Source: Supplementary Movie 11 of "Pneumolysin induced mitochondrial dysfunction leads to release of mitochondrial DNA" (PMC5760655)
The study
The authors expose human alveolar epithelial cells and living human lung tissue to Streptococcus pneumoniae or to its purified pore-forming toxin, pneumolysin, and use live imaging to examine mitochondria.

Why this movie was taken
It is the no-toxin control in a set of three; the companion movies show cells given 0.1 or 1.0 µg/ml pneumolysin. Unstimulated A549 cells (a human lung alveolar epithelial line) are loaded with TMRE (red), a dye that collects in mitochondria according to their membrane potential. It is used in non-quenching mode, so lower fluorescence means depolarisation. Grey is the transmitted-light (DIC) image, overlaid in one panel. Confocal time-lapse, with live cells kept at 37 °C and 5% CO2. The printed clock runs from -60 to 800 sec; what time zero marks in this control is not stated. Frames are roughly 10 s apart, estimated from the clock and frame count. Scale bar 35 µm.

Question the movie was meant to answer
How does the mitochondrial TMRE signal behave over the recording in cells given no toxin?

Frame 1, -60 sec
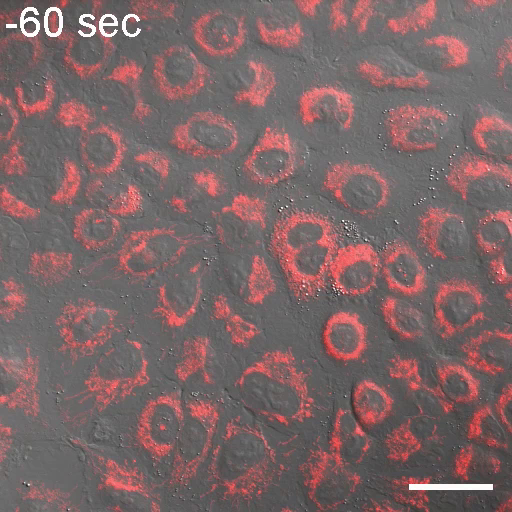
These A549 cells, a human lung tumour line used as a model of the alveolar epithelium, are polarised and respiring. Their respiratory chain pumps protons out of the mitochondrial matrix, leaving it electrically negative, and ATP synthase uses that gradient to make ATP. TMRE, a permeant cation, accumulates accordingly, first across the plasma membrane and then much more into mitochondria. In non-quenching mode, depolarised mitochondria would lose dye and dim.

Nearly every cell holds TMRE in a ring or cap around a dark nucleus, with little in the outer cytoplasm, so the potential is maintained across the population. Thinly spread cells extend thread-like mitochondria toward their edges, while compact cells pack theirs into dense collars where single organelles cannot be resolved. Brightness differs between cells, which may reflect mitochondrial mass, dye loading or focal height as much as potential. One large cell appears to have two nuclei, not unusual in a tumour line, and the refractile granules around it are probably lipid droplets or lamellar-body-like vesicles.

Pneumolysin binds membrane cholesterol and forms pores that, in other work, let calcium in, a load that can depolarise mitochondria. Without toxin, this control tests whether the potential holds during imaging itself, given possible bleaching, light damage and dye drift.

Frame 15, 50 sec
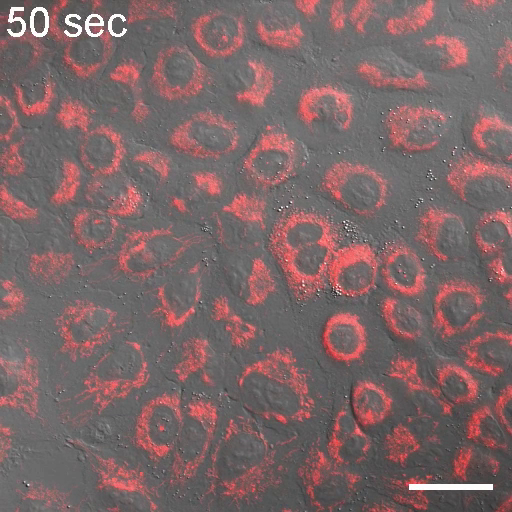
The cells hold their mitochondrial potential through these 110 seconds, and nothing steps up or down as the clock passes zero. Each cell keeps its TMRE collar at about the same brightness, and the dark nuclei and outer cytoplasm gain no diffuse dye, as they might if mitochondria were releasing it. TMRE re-equilibrates within seconds to minutes, so a large, sustained collapse should already have begun to show. Holding this level takes continuous work, because protons constantly return through ATP synthase and leak across the inner membrane, and the respiratory chain must pump them out again.

The thread-like mitochondria in the spread cells keep their overall layout and do not break into swollen spheres. Their fine detail changes slightly, probably through small movements along microtubules, though a slight focus change could contribute. Cell and nuclear outlines also hold, with no swelling or blebbing, so early imaging has caused no obvious injury.

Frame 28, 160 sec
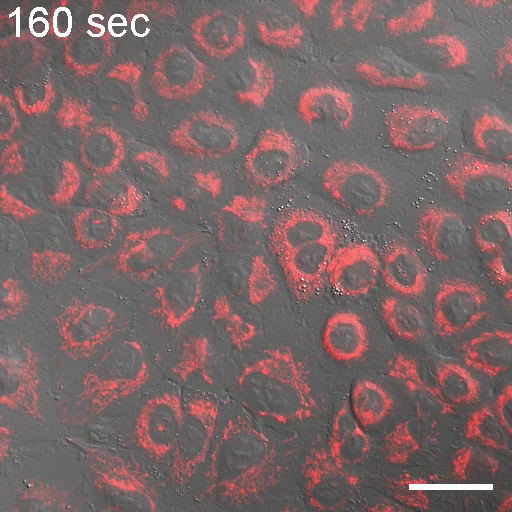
The mitochondrial potential holds for another 110 seconds, so the cells have now kept nearly all their TMRE through about 220 seconds of imaging. The collars look similarly bright in compact and spread cells alike, the field as a whole has lost only about 2% of its signal, and no dye spreads into the nuclei. Bleaching and light damage have therefore had little effect so far. A steady signal also suggests a stable plasma-membrane potential, because that sets how much TMRE the cytosol offers to mitochondria. It cannot exclude small or very brief depolarisations of single organelles, especially within the crowded collars.

The cells are stable but not static. In the spread cells, mitochondrial threads bend and shift locally while the network remains thread-like, and small refractile granules between nuclei rearrange. If these granules are vesicles or lipid droplets in thin cytoplasm, motor transport and passive jiggling probably both contribute. The cell bodies and nuclei stay in place, without rounding or swelling.

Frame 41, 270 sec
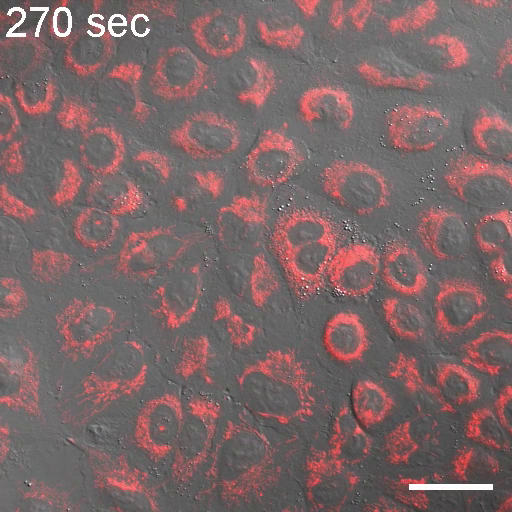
The cells still hold their mitochondrial potential after 330 seconds of imaging, with proton pumping keeping pace with proton return. TMRE stays concentrated in the collars, while the nuclei remain dark. Brightness differences between neighbours also persist: the compact round cell remains bright and paler cells do not catch up. This makes ongoing uneven dye loading a less likely cause and favours stable differences in mitochondrial packing, focal height or potential, which this signal cannot separate.

In the large spread cell beside that round cell, short mitochondria at the edge of the perinuclear network shift and change outline, while the network keeps its place. Motor transport along microtubules probably contributes, perhaps with some fusion and fission, but single events cannot be followed here. A few fine threads in other spread cells become harder to see, more likely from leaving the thin optical section than from depolarising, since neighbouring mitochondria stay bright. The cell bodies show no swelling or blebbing.

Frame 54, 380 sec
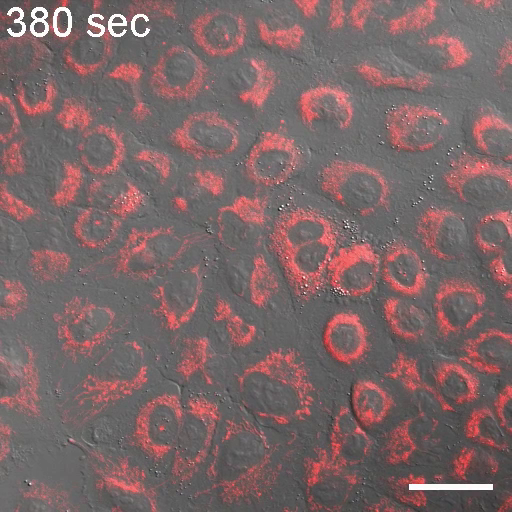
The cells keep their mitochondria polarised through another 110 seconds, now 440 seconds into imaging, with no cell visibly losing its TMRE collar. The signal is not perfectly flat: the field has lost about 4% since the start, slowly and without a step, as bleaching or slow dye loss would do, although a slight fall in potential would look the same. If the toxin movies used the same imaging settings, a marked TMRE loss there within this time would be hard to blame on imaging alone.

Mitochondria keep rearranging locally while polarised. In the cell beside the binucleate-looking one, a wavy thread straightens against the nuclear border and appears to join the mitochondrial cap, and elsewhere threads bend without the network breaking into swollen spheres. A few cells hold a small TMRE-bright spot within the nuclear outline that stays in place, perhaps mitochondria caught in a nuclear fold or lying just above or below the nucleus.

One pale cell, partly hidden under the clock, changes shape: from about 330 sec its previously faint margin sharpens into a raised rim. It is probably thickening or tensing at that edge, as motile epithelial cells do, and none of the neighbours I can follow does the same.

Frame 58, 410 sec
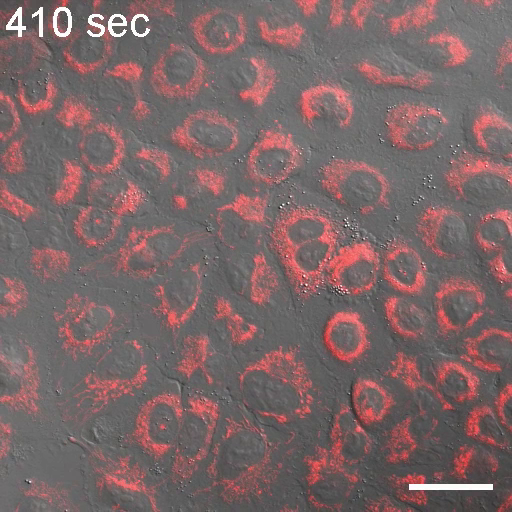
The cells keep their mitochondria polarised over these 30 seconds, with the TMRE collars intact and the nuclei still dark. No cell shows a whole-collar dip and recovery, so there is no sign of a brief, cell-wide depolarisation at this roughly 10-second sampling. Brief potential drops in single mitochondria, known from other cells, could still be hidden in the dense collars.

The short mitochondria at the edge of the large spread cell's network change outline slightly but keep their places, consistent with small local movements rather than fragmentation. The refractile granules regroup between nuclei but stay in the same neighbourhoods, suggesting confined jiggling or short back-and-forth transport rather than directed travel.

The pale cell with the raised rim goes on changing: its margin now stands out sharply and a crease runs from its corner across the neighbouring cytoplasm, as if the edge were pulling on what it is attached to. That is probably actomyosin tension in one cell. The cells around it neither round up nor bleb.

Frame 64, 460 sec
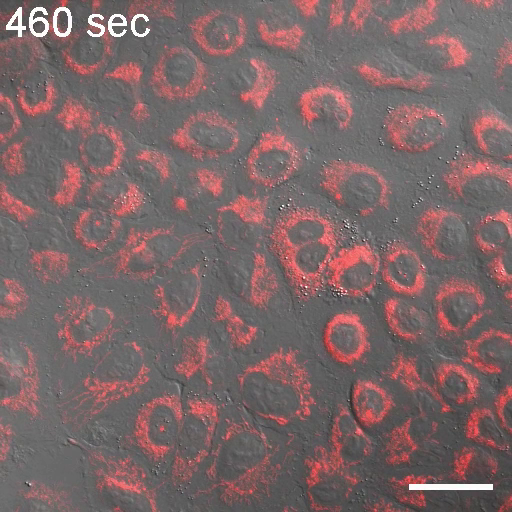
The cells still keep their mitochondria polarised after 520 seconds of imaging, so respiration continues to balance proton return across the population. No TMRE collar drops out in any cell, including the compact round cell and its paler neighbours, and the nuclei gain no diffuse dye.

Mitochondria in the spread cells remain long and thread-like, and the thread lying along the nucleus beside the binucleate-looking cell keeps its smooth course. A short mitochondrion beyond the edge of the large spread cell's network stays bent into a hook. The network is not fragmenting across the population, as stressed or calcium-loaded mitochondria often do in other cells.

The clearest event is in the pale cell with the raised rim, whose margin now pulls back by about 1 to 1.5 µm while its crease persists. An edge that first thickens and then withdraws is probably losing adhesion or contracting, an ordinary event in a living monolayer, although early light stress in one cell cannot be ruled out. The refractile granules beside the binucleate-looking cell regroup without leaving the area, and the cell bodies around the retracting edge show no swelling or blebbing.

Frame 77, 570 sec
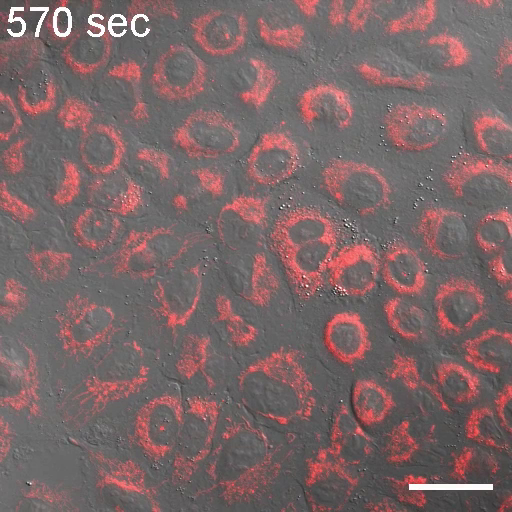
The cells keep their mitochondria polarised after 630 seconds of imaging, so proton pumping still nearly matches proton return. The field has lost only about 5% of its TMRE signal since the start, gradually and in compact and spread cells alike, and the nuclei gain no diffuse dye.

The clearest change is in how mitochondria are arranged. In the spread cell with the longest threads, the fan of mitochondria beside its nucleus shifts and regroups, while thin threads still reach toward the cell edge. At the edge of the large spread cell's network, short and rounded mitochondria regroup into a column along the cell's margin. In the compact cell with mitochondria lying across its nucleus, by contrast, the dense central clump holds its place and its dye. Local rearrangement without dye loss fits cytoskeleton-based movement, perhaps with some fusion and fission.

The pale cell's margin draws back by roughly another micrometre until about 510 sec and then stops, so its retraction is limited rather than progressing to detachment. The other cells hold their outlines, and their mitochondria do not break up into swollen spheres across the population, so this looks like normal remodelling rather than injury.

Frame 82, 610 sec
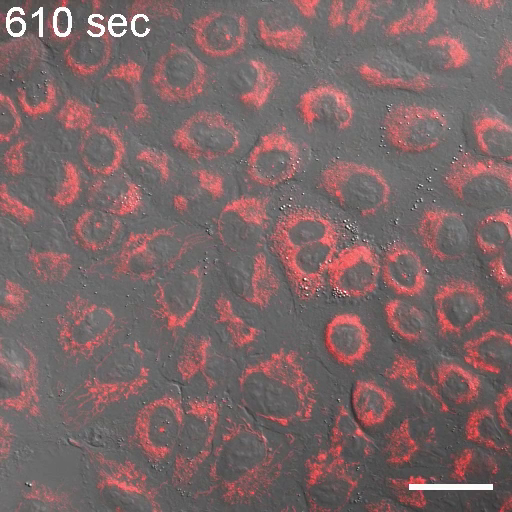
The cells keep their mitochondria polarised through another 40 seconds, now 670 seconds into imaging. No TMRE collar fades or flashes, and the nuclei stay free of diffuse dye, so respiration is still offsetting proton return without visible strain.

Mitochondria continue to rearrange on a scale of seconds. In the compact cell with mitochondria lying across its nucleus, the overlying group shifts a little within the nuclear outline while its collar holds. In the spread cell with the fan, threads beside the nucleus look more curved and distinct. Bending along the cytoskeleton could do this, but the cell's nucleus also looks clearer, so a slight focus change probably contributes, and I would not call it fusion or new growth. By contrast, the TMRE-bright spots within a few nuclear outlines keep their places, consistent with mitochondria held in a fold or against the nuclear surface. The pale cell keeps its drawn-in, thickened margin without further retraction, and the other cells neither bleb nor round up.

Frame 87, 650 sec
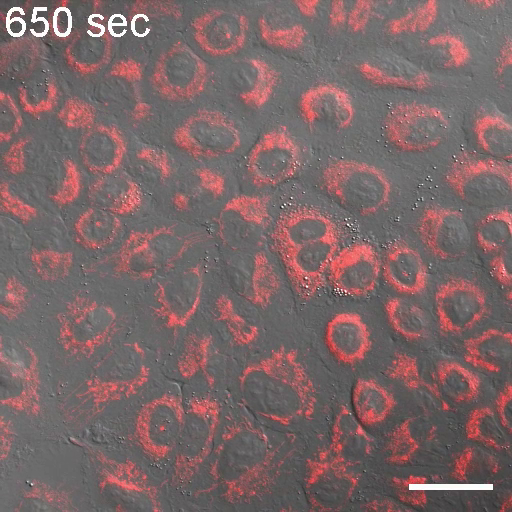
The cells keep their mitochondria polarised through another 40 seconds, 710 seconds into imaging, with proton pumping still covering the leak and ATP synthesis. The TMRE collars hold their brightness from the bright round cell to its paler neighbours, and the nuclei gain no diffuse dye.

One mitochondrion now shows directed movement. In the spread cell with the fan, a thick thread stretches away from the perinuclear mass toward the cell edge, its tip advancing about 3 µm in 40 seconds while the thread becomes thinner and straighter. Lengthening along one line with thinning is what a motor pulling the tip along a microtubule would produce, probably kinesin because the movement is outward, although nothing here labels the motor. A neighbouring thread stays put, so the whole cell has not simply shifted, and the thread keeps its TMRE as it extends.

In the compact cell with mitochondria lying across its nucleus, the overlying group changes only slightly. The refractile granules shuffle locally, and the cells show no swelling or blebbing.

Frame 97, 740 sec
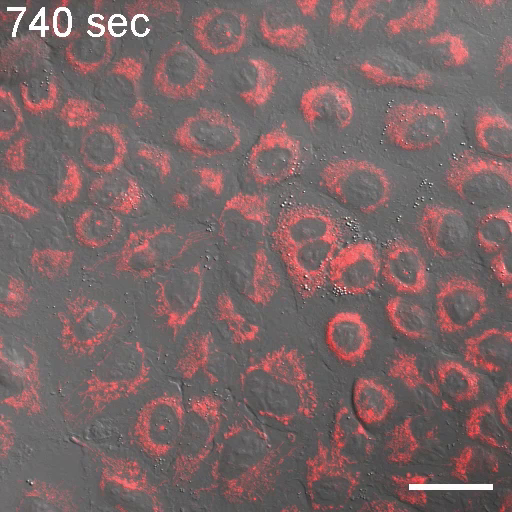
The cells keep their mitochondria polarised after 800 seconds of imaging. Neither the bright round cell nor its paler neighbours lose their TMRE collars, and the nuclei gain no diffuse dye. The field has lost about 6% of its signal since the start, a slow drift that could be bleaching, dye loss or a small fall in potential.

Two spread cells change the most. In the cell with the fan, the thread that had stretched outward loses its outer part within about 10 seconds and is then much shorter, probably recoiling, though it may have broken or left the thin optical section. Fine threads still run toward the cell edge.

In the large spread cell, the long mitochondrial strand beneath the nucleus becomes a chain of beads. It is continuous at 650 sec, shows one thin place by about 680 sec and another by 720 sec, and by 740 sec its end is a rounded bead. Focus is an unlikely cause, because threads in the cell beside it stay sharp and unbroken in the same frames. The strand is either pearling, which can occur reversibly in healthy cells (PMC13627768), or dividing, and this resolution cannot tell whether thin links remain. Light could contribute: in fibroblasts whose mitochondria divide poorly, laser excitation of TMRM-like dyes beads the mitochondria (PMC11853634). The beads stay TMRE-bright, so beading does not mean depolarisation. The cells show no blebbing or swelling.

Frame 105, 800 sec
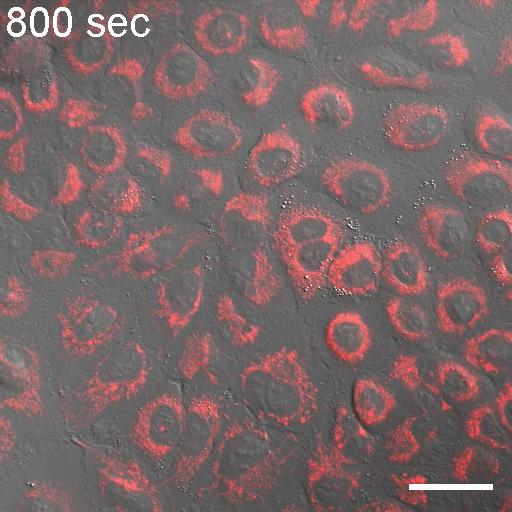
The cells end the recording with their mitochondria still polarised. Over 860 seconds no TMRE collar collapses and no nucleus visibly gains diffuse dye, so respiration has offset proton return throughout. The signal does drift: the field ends about 6% below its start, falling smoothly and in nearly every cell. Bleaching or slow dye loss from all cells would give this pattern, and so would a slight fall in potential; TMRE brightness alone cannot separate them. No cell shows the abrupt loss expected of collapse.

In the cell with the fan, thin mitochondria run toward the cell edge and the mass beside the nucleus stays compact. In the large spread cell the beading goes further: the rounded bead at the end of the strand separates from the rest, and at the edge of the network one mitochondrion becomes a TMRE-bright sphere about 2 µm across, larger than its neighbours. Separation favours division for at least that bead, while the sphere could be a swollen or tightly curled mitochondrion. Mild light stress is possible, but both keep their TMRE and other spread cells keep their threads, so the change is local. The pale cell's margin remains drawn in and raised, and the other cell bodies show no blebbing or swelling.

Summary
A549 cells keep their mitochondria polarised by pumping protons out of the matrix as fast as ATP synthesis and leak let them return. TMRE, a permeant cation, follows this potential, so its retention reports that the balance holds. At -60 sec nearly every cell carries TMRE in a perinuclear collar or cap, and spread cells also extend thread-like mitochondria toward their edges. Through 270, 460 and 610 sec, no cell loses its collar and no nucleus visibly gains diffuse dye, but the field dims slowly and smoothly by about 6% in all.

The mitochondria still move. In the spread cell with a fan, one thread stretches about 3 µm outward between 610 and 650 sec and then shortens abruptly. In a large spread cell, the strand beneath the nucleus is continuous at 650 sec and beaded by 740 sec, and by 800 sec one end bead has separated and one mitochondrion has become a sphere, all still holding TMRE. One pale cell, partly hidden by the clock, raises its margin from about 330 sec and draws it back 2 to 3 µm by about 510 sec; the other cells neither swell nor bleb.

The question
Without toxin, the mitochondrial TMRE signal is nearly stable: no collapse, no cell-wide flicker, and a gradual loss of about 1% by 50, 3% by 270, 5% by 610 and 6 to 7% by 800 sec. Nearly every cell shares the drift (median about 9% within its collar, none above about 20%), and bright and pale cells keep their ranking. Uniform loss suggests bleaching or slow dye loss, but a slight depolarisation would look the same. In the companion movies the field falls by about 24% with 0.1 µg/ml toxin and 84% with 1.0 µg/ml by 800 sec. If imaging settings match, the drift seen here can explain only a minor part of those losses. Brief depolarisations of single mitochondria hidden in dense collars or between frames are not excluded.

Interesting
First, the strand in the large spread cell turns into TMRE-bright beads late in the recording, although rounded mitochondria lay elsewhere in that network from the start. Focus is unlikely, because threads in the adjoining cell stay sharp in the same frames. Reversible pearling occurs in healthy cells (PMC13627768), and laser light with TMRM-like dyes beads mitochondria in fission-restricted fibroblasts but not in HeLa cells (PMC11853634). I am confident of the beading, not of its cause; varying the light dose, with matrix and outer-membrane markers and Drp1 inhibition, would separate pearling, fission and light stress.

Second, neighbouring cells keep different TMRE brightness throughout, with the compact round cell always among the brightest. This could reflect mitochondrial packing, focal height or true differences in potential. The persistence is certain, the cause unknown. TMRE could be compared with a potential-independent mitochondrial marker in z-stacks, then with signal after FCCP.

Third, several cells hold a TMRE-bright spot within the nuclear outline from -60 to 800 sec. It could be mitochondria caught in a nuclear fold or lying above or below the nucleus. I am confident that it persists, but not of its position; confocal z-stacks with nuclear-envelope and mitochondrial markers would settle it.

